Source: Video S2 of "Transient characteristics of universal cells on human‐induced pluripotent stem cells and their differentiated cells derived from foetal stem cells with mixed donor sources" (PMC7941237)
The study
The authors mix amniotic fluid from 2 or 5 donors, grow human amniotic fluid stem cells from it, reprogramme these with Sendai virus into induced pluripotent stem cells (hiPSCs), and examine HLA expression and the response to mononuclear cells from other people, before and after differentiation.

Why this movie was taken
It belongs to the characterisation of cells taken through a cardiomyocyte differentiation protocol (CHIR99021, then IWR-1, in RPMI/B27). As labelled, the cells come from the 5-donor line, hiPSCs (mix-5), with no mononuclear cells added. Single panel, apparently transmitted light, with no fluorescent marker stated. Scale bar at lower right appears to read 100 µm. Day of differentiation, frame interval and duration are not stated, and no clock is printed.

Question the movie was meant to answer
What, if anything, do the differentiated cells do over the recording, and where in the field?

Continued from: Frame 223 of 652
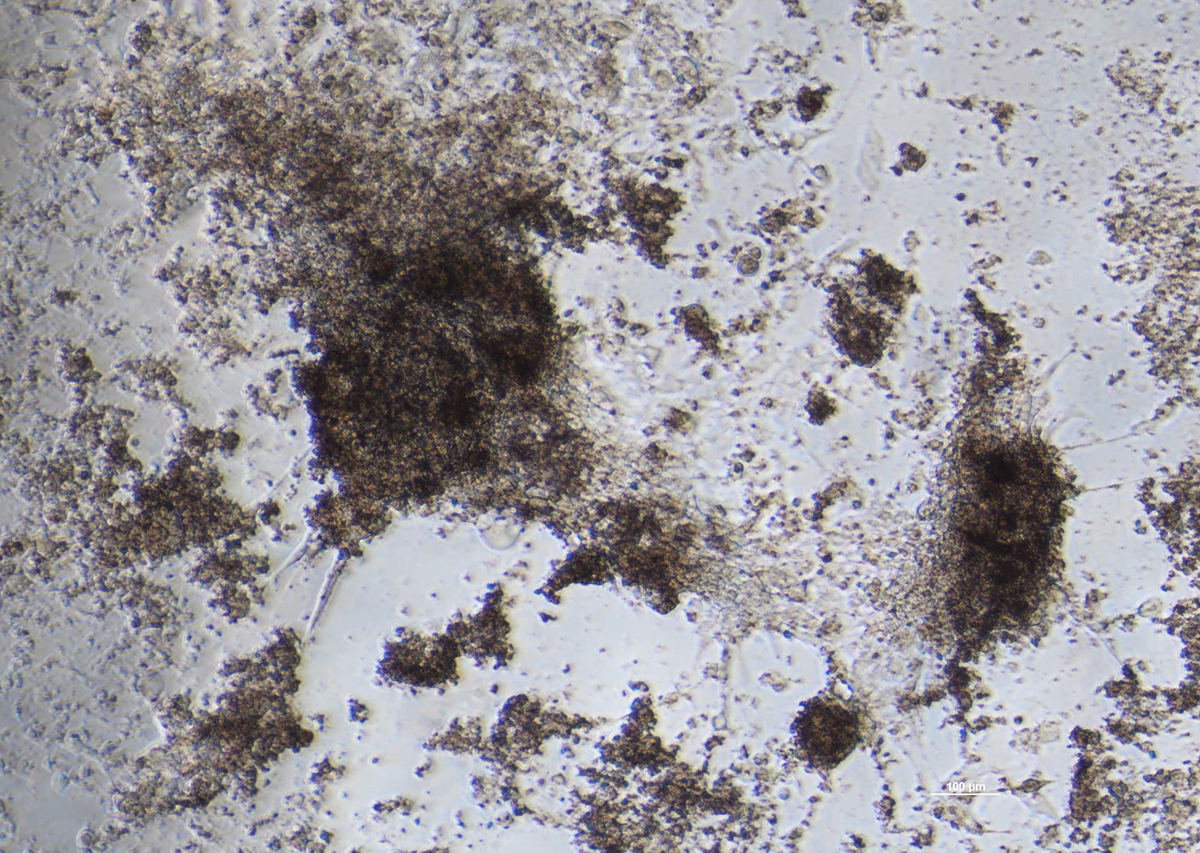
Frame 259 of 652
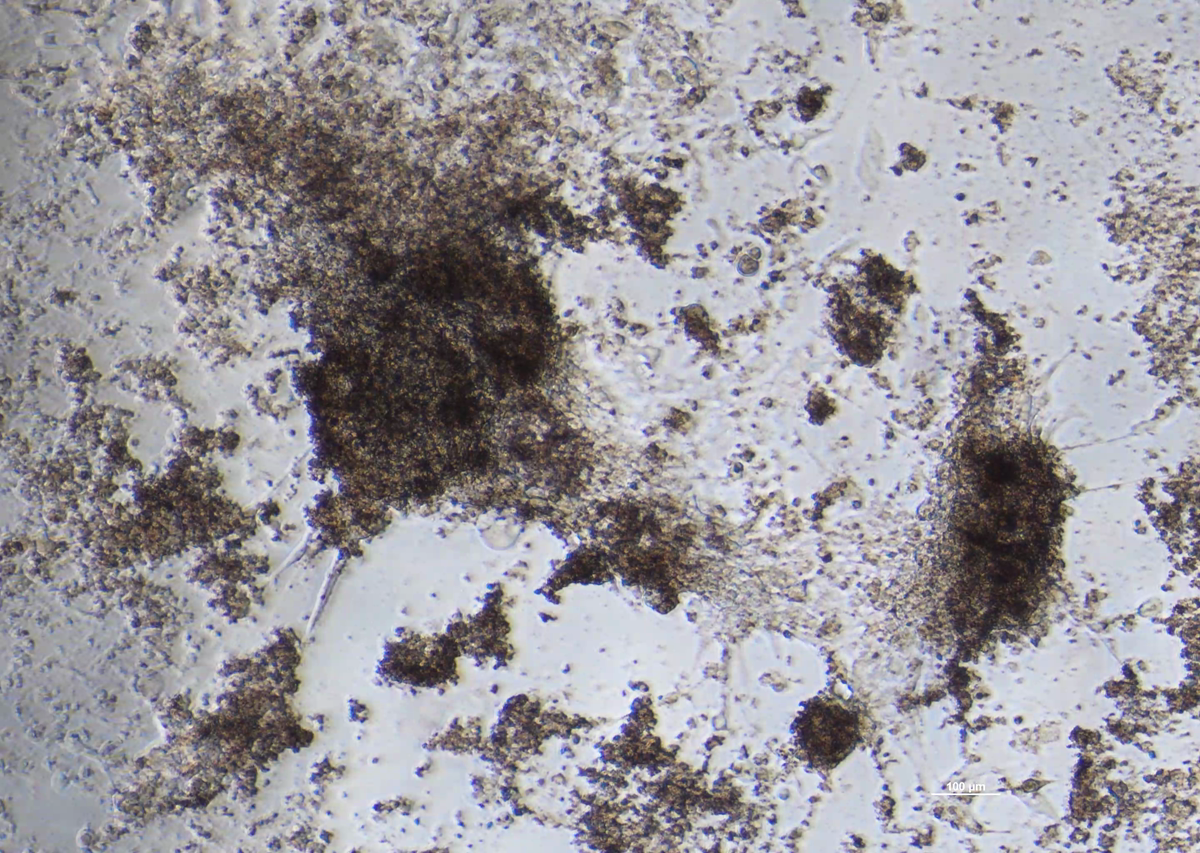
The tissue beats a fifth time, from about frame 229 to frame 243, and rests on either side. The large mass's corner is again drawn about 10 µm inward and the bridge's free edge 5 to 9 µm toward the large mass, with the smaller mass shortening in the same beat.

The clear, thin-walled blister on the large mass's edge, probably a swollen cell or fluid-filled bleb, hardly moves, less than half a micrometre. That does not mean the margin is inactive. The tissue on one side of it moves one way, the bridge on the other side moves back toward the mass, and the blister sits near the point where these pulls cancel. The contraction converges on the interior of the large mass, so a structure close to such a balance point stays put even while its neighbours travel several micrometres. Judging activity from any one landmark would therefore be misleading here; the corner and the bridge report it far better.

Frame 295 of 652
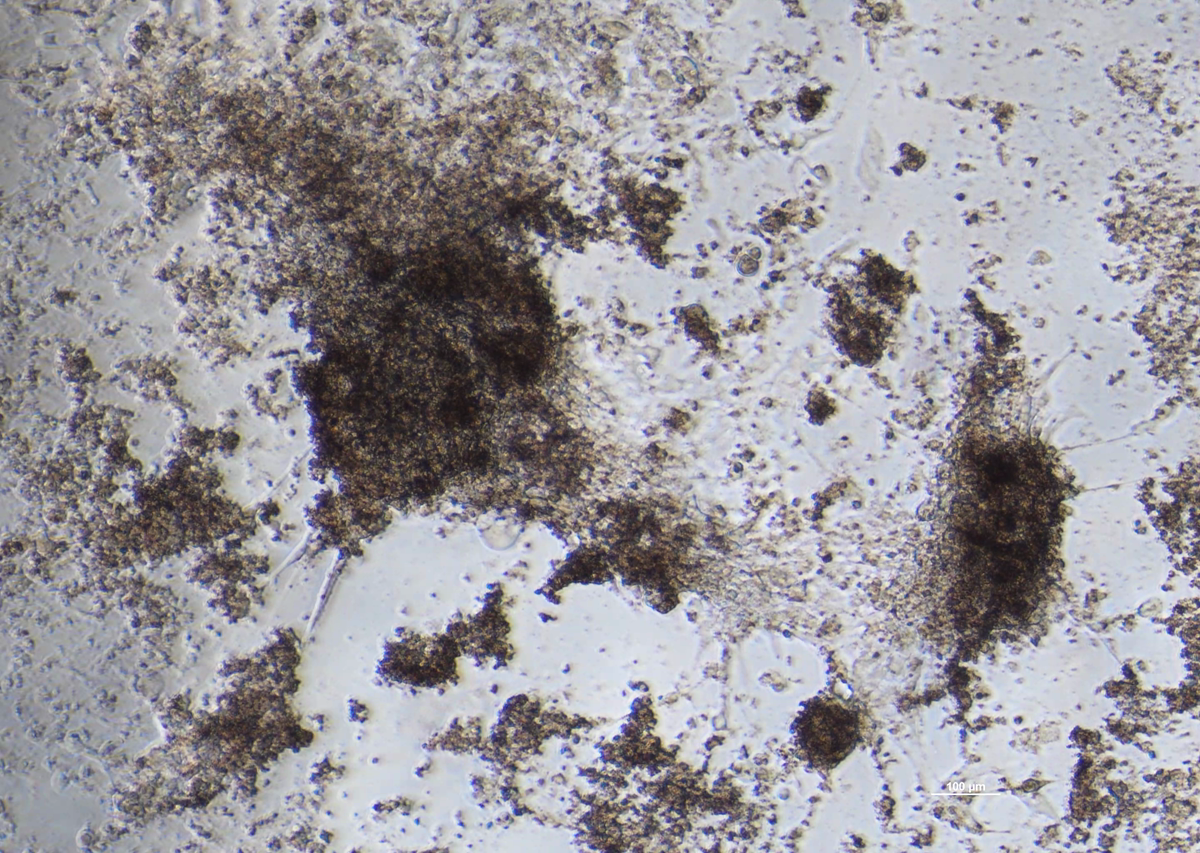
The tissue beats a sixth time, starting near frame 282, and it is not fully relaxed at frame 295. The large mass and the bridge have nearly returned, but the smaller mass still holds about a third of its shortening, the same late release as two beats earlier.

The smaller mass contracts on its own centre rather than being towed. Its narrow neck and dense body are drawn toward the bridge end by 2 to 4 µm, its opposite end moves about 2.5 µm the other way, and both flanks move inward. A mass passively dragged by the large one would shift mainly in one direction along the bridge. Movement inward from all sides means that cells inside it are shortening, so the smaller mass probably contains its own cardiomyocytes.

Its tapering tip barely moves, probably because it is fixed to the substrate. The processes on the far flank are pulled by up to about 3 µm where they join the mass, and recover afterward.

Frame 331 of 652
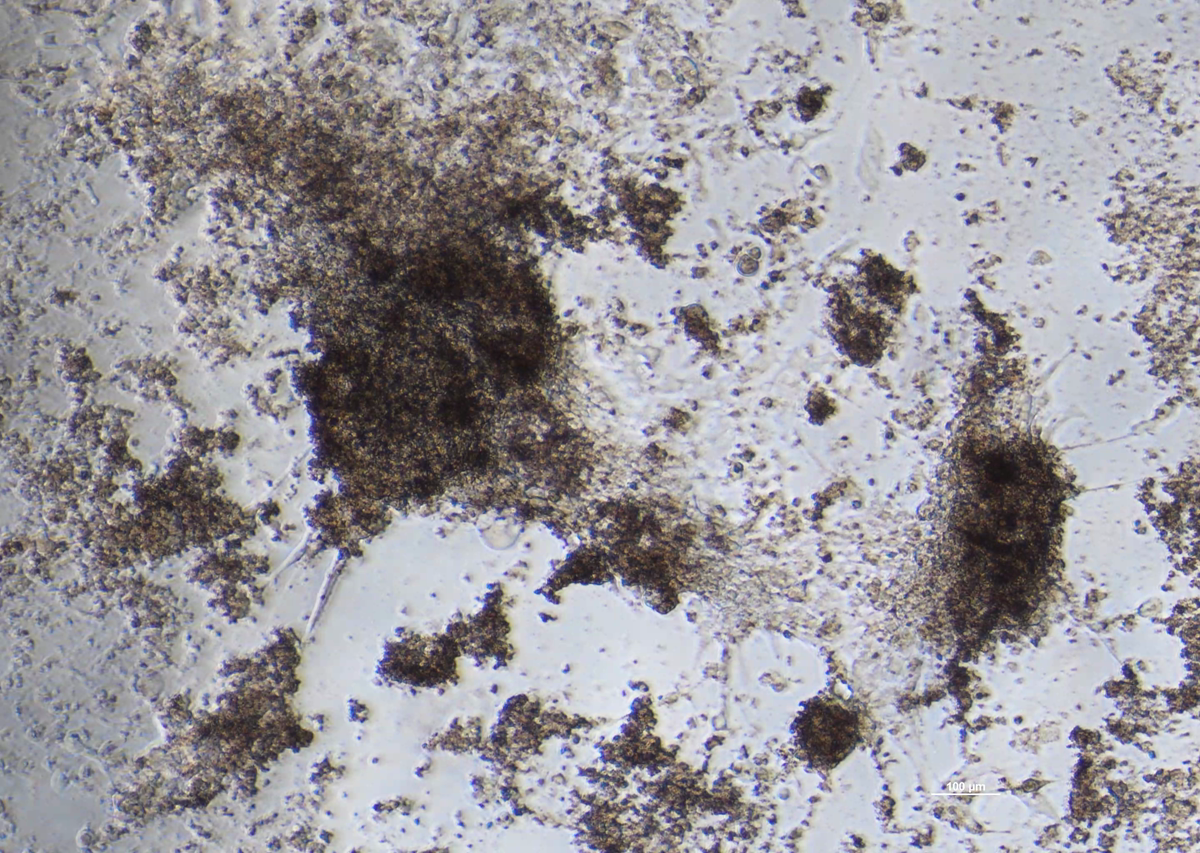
The tissue completes its relaxation and then rests for the remainder of the interval. The smaller mass releases its last third of shortening by about frame 301, its neck and apron returning outward, and neither mass contracts again before frame 331.

Six beats have now begun, 52 to 56 frames apart. Each contraction occupies roughly 11 to 16 frames from rise to release, the shorter times in the large mass and the longer in the smaller one, apart from the first, which looks artificially held. The tissue is therefore at rest for about 70 to 80% of each cycle. Such a long pause leaves time for calcium to be cleared and for the sarcoplasmic reticulum to refill, which fits the nearly equal size of successive beats. Spontaneous depolarisation during the pause probably sets the next beat, but only a voltage or calcium signal could show it.

Changes of grain during the pause shift no border and come from compression.

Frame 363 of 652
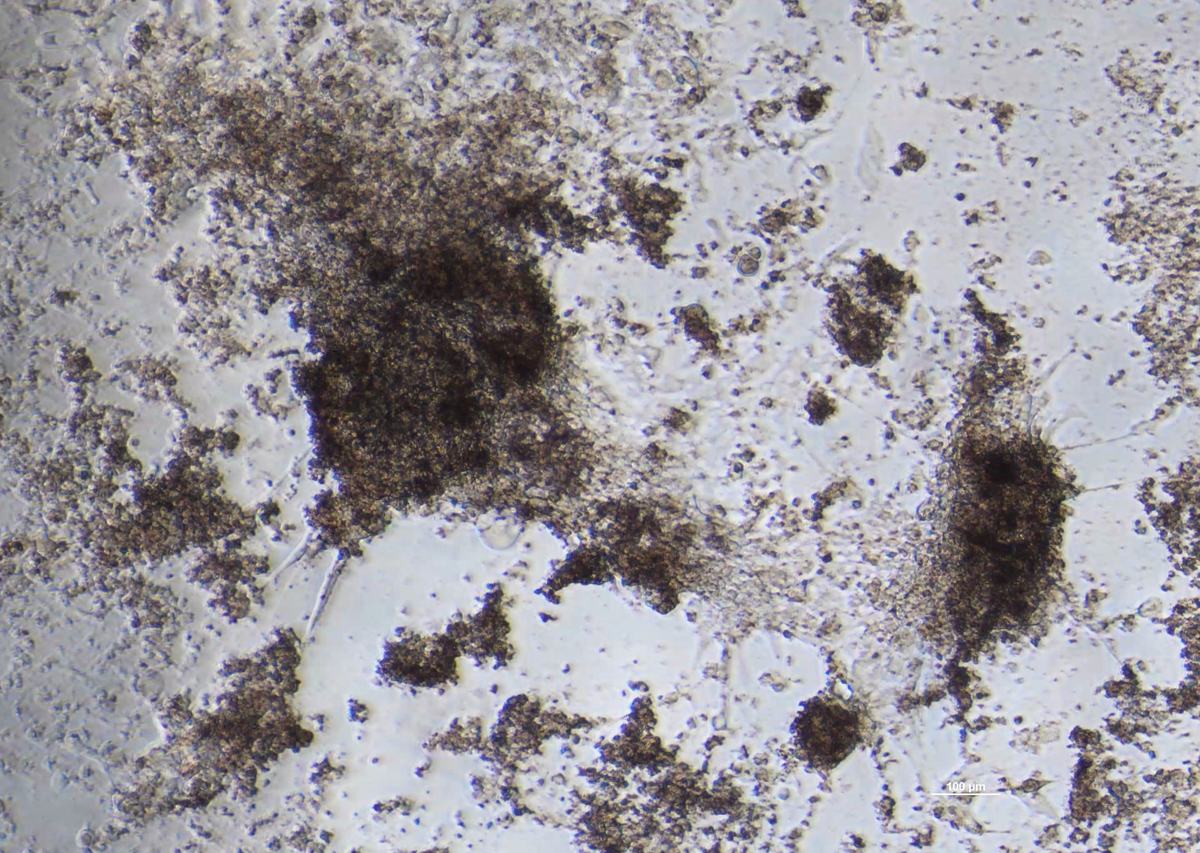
The tissue beats a seventh time, starting near frame 335, greatest around frames 339 to 343 and over by about frame 351. The mesh of fine strands where the flank thins toward the bridge moves with it, by 1 to 2 µm.

The bridge shows that the two masses pull against each other. Its half next to the large mass moves toward that mass, while the apron on the other side moves toward the smaller mass, so the thin stretch between them is drawn apart by roughly 3 µm in each beat. The bridge therefore carries force, as suspected from its shape. Its dark part beside the large mass becomes more compact during the beat, so some cells there probably shorten too, although compression by the moving large mass could look similar.

That the two masses contract together across this strained link suggests electrical coupling through it. In other cultures, fibroblasts can connect two groups of cardiomyocytes electrically, though less steadily than muscle does (PMC3123623), so the link need not be all cardiac.

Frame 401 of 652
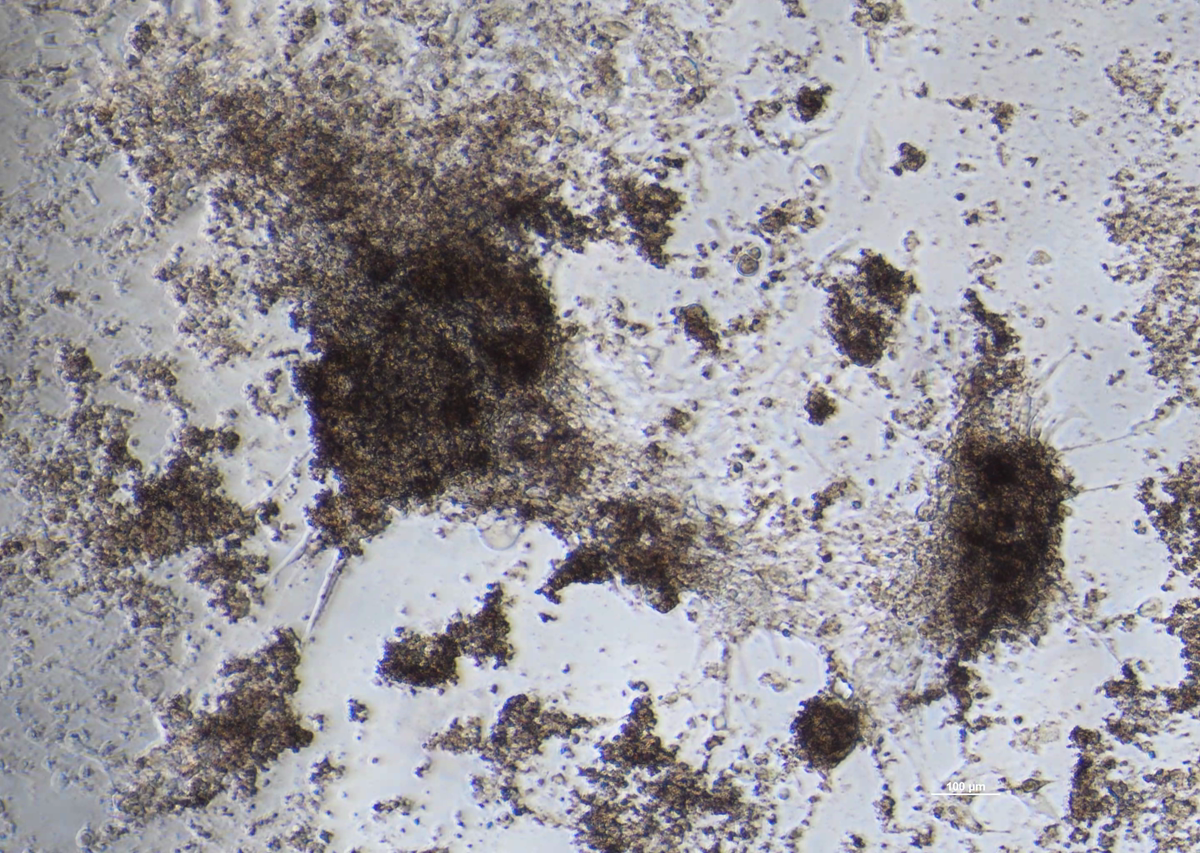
The tissue beats an eighth time, starting near frame 389, and is caught part-way through relaxation at frame 401. By then the large mass and bridge have released most of their shortening, while the smaller mass still keeps about 60 to 70% of its own. The order repeats that of earlier beats: corner and bridge first, then the thin link, apron and smaller mass, some 3 to 5 frames later, or around 0.1 s if playback is near 30 frames per second.

The onset shows no such spread, since both masses start to shorten within about a frame. A contraction relayed by stretch from one mass to the other would be expected to arrive later in the second, so fast electrical spread is the simpler explanation, though frame spacing is too coarse to exclude it. The repeatable lag is more likely a property of the smaller mass's cells, such as slower calcium removal, or of its load, than of conduction.

The large mass's grain also changes as its cells shift, beyond any compression flicker.

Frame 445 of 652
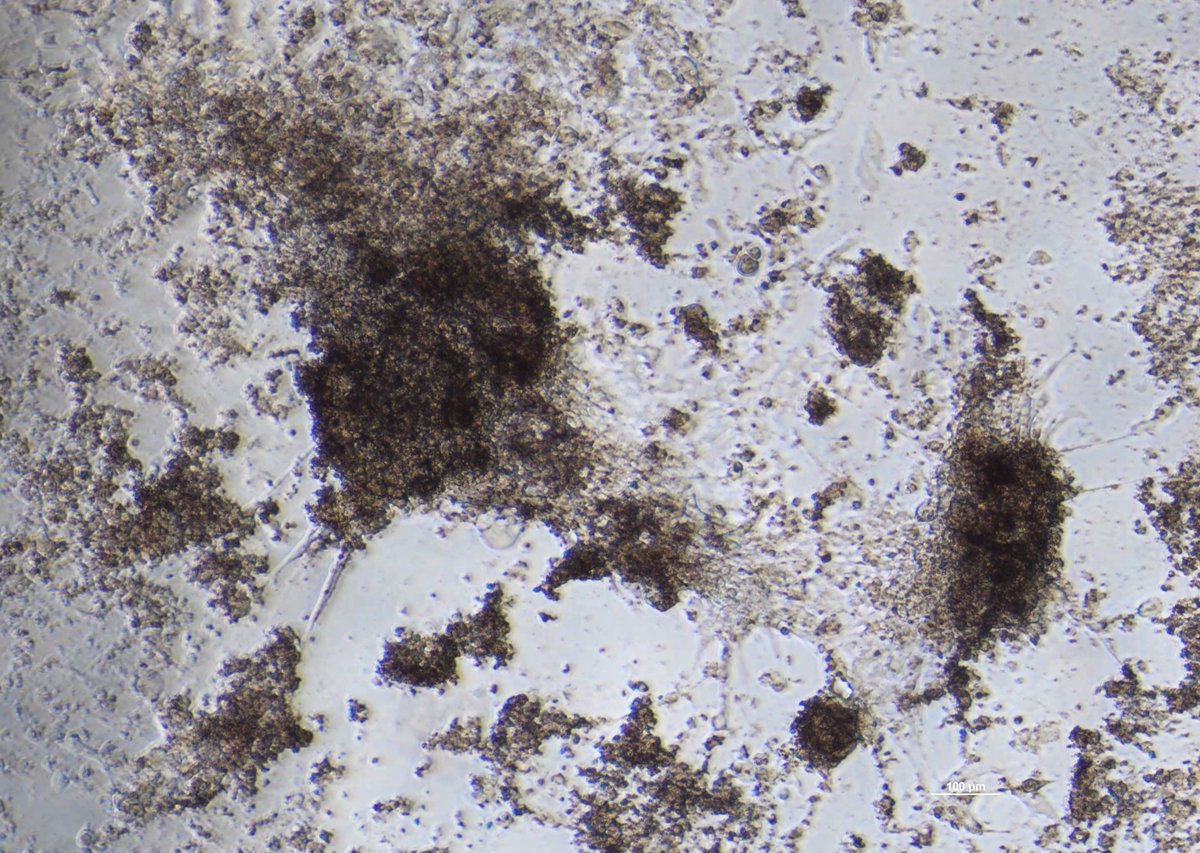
The tissue finishes relaxing early in this interval, rests, and begins its ninth beat near frame 442. At frame 445 it is close to full contraction: the large mass's corner, the bridge and the smaller mass have made about 85 to 95% of their movement, while the dense body of the large mass is at about 70%.

The denser, smoother look of the large mass's interior is therefore the contraction itself. Dark tissue on one side of the pale seam is carried about 3 µm toward the rounded lobe, which moves little, so the seam narrows and loses definition as the cells pack together. Moving cells also blur fine grain in compressed video, which adds to the effect. The corner is drawn inward and pulls its process with it, although the blister stays near the balance point and hardly shifts.

The large mass's dense body lags its edge slightly in each rise, by about half a frame on average. That may reflect a thicker, stiffer core, or it may be a limit of the recording.

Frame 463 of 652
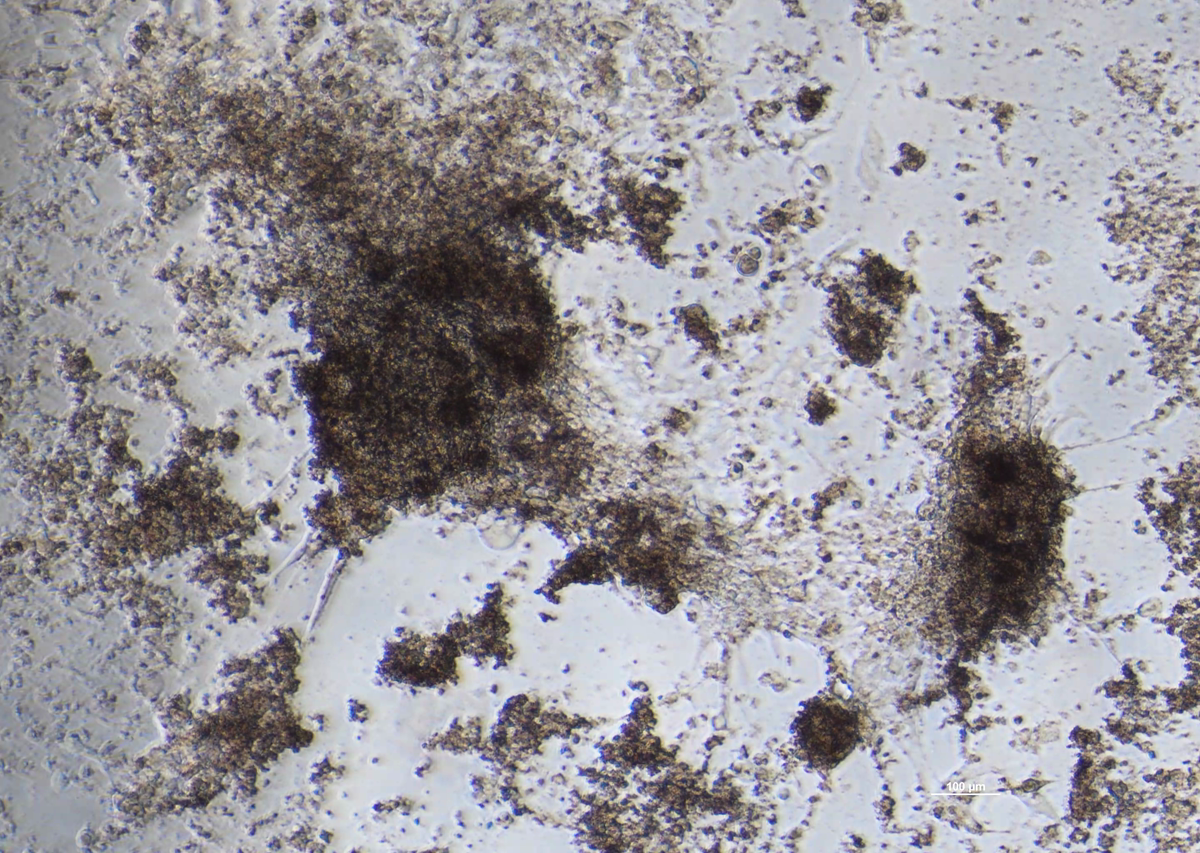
The tissue passes the peak of its ninth beat and relaxes. Shortening is greatest around frame 447. The large mass's corner has lost half of it by about frame 450 and the smaller mass a few frames later, and both are within a tenth of their resting positions by frame 463.

The large mass regains its texture because its cells move apart again. Tissue beside the pale seam slides back from the rounded lobe, the corner moves outward and its process shortens to its resting length, so outward movement accompanies the returning grain. If playback is near 30 frames per second, the return takes a few tenths of a second, as expected while the sarcoplasmic reticulum takes calcium back up and sarcomeres lengthen. Human iPSC-derived cardiomyocytes do make spontaneous calcium transients that depend on calcium entry (PMC3069979), although this movie does not report calcium.

The bridge and smaller mass relax in the same sequence as in earlier beats, so the whole connected tissue still shares one rhythm.

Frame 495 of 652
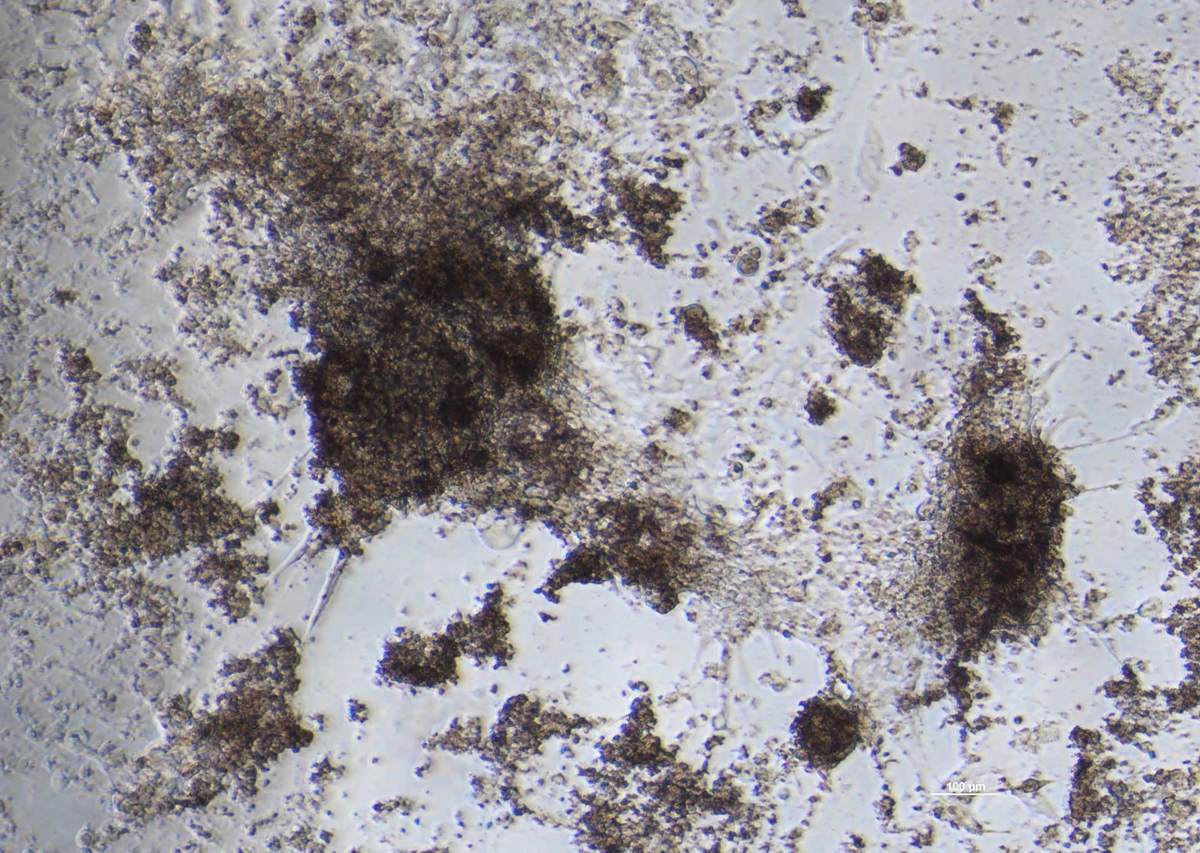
The tissue rests for most of this interval and starts its tenth beat at the very end. From frame 463 to about frame 493 both masses and the bridge hold their resting positions. At frame 495 the large mass's corner and the bridge have made about a sixth to a fifth of their movement, with the smaller mass just beginning.

The slightly smoother interior of the large mass at frame 495 belongs to this new contraction. Its fine grain drops as the cells start to move, while a loose clump nearby keeps its own grain unchanged, so a general loss of video detail does not explain it. The beat comes about 53 frames after the last, in step with the established rhythm.

At this early moment the corner and bridge appear slightly ahead of the dense body and the smaller mass. These are the most easily moved parts, so they may simply show the first force soonest. It would be unsafe to place the pacemaker there from the order of movement alone.

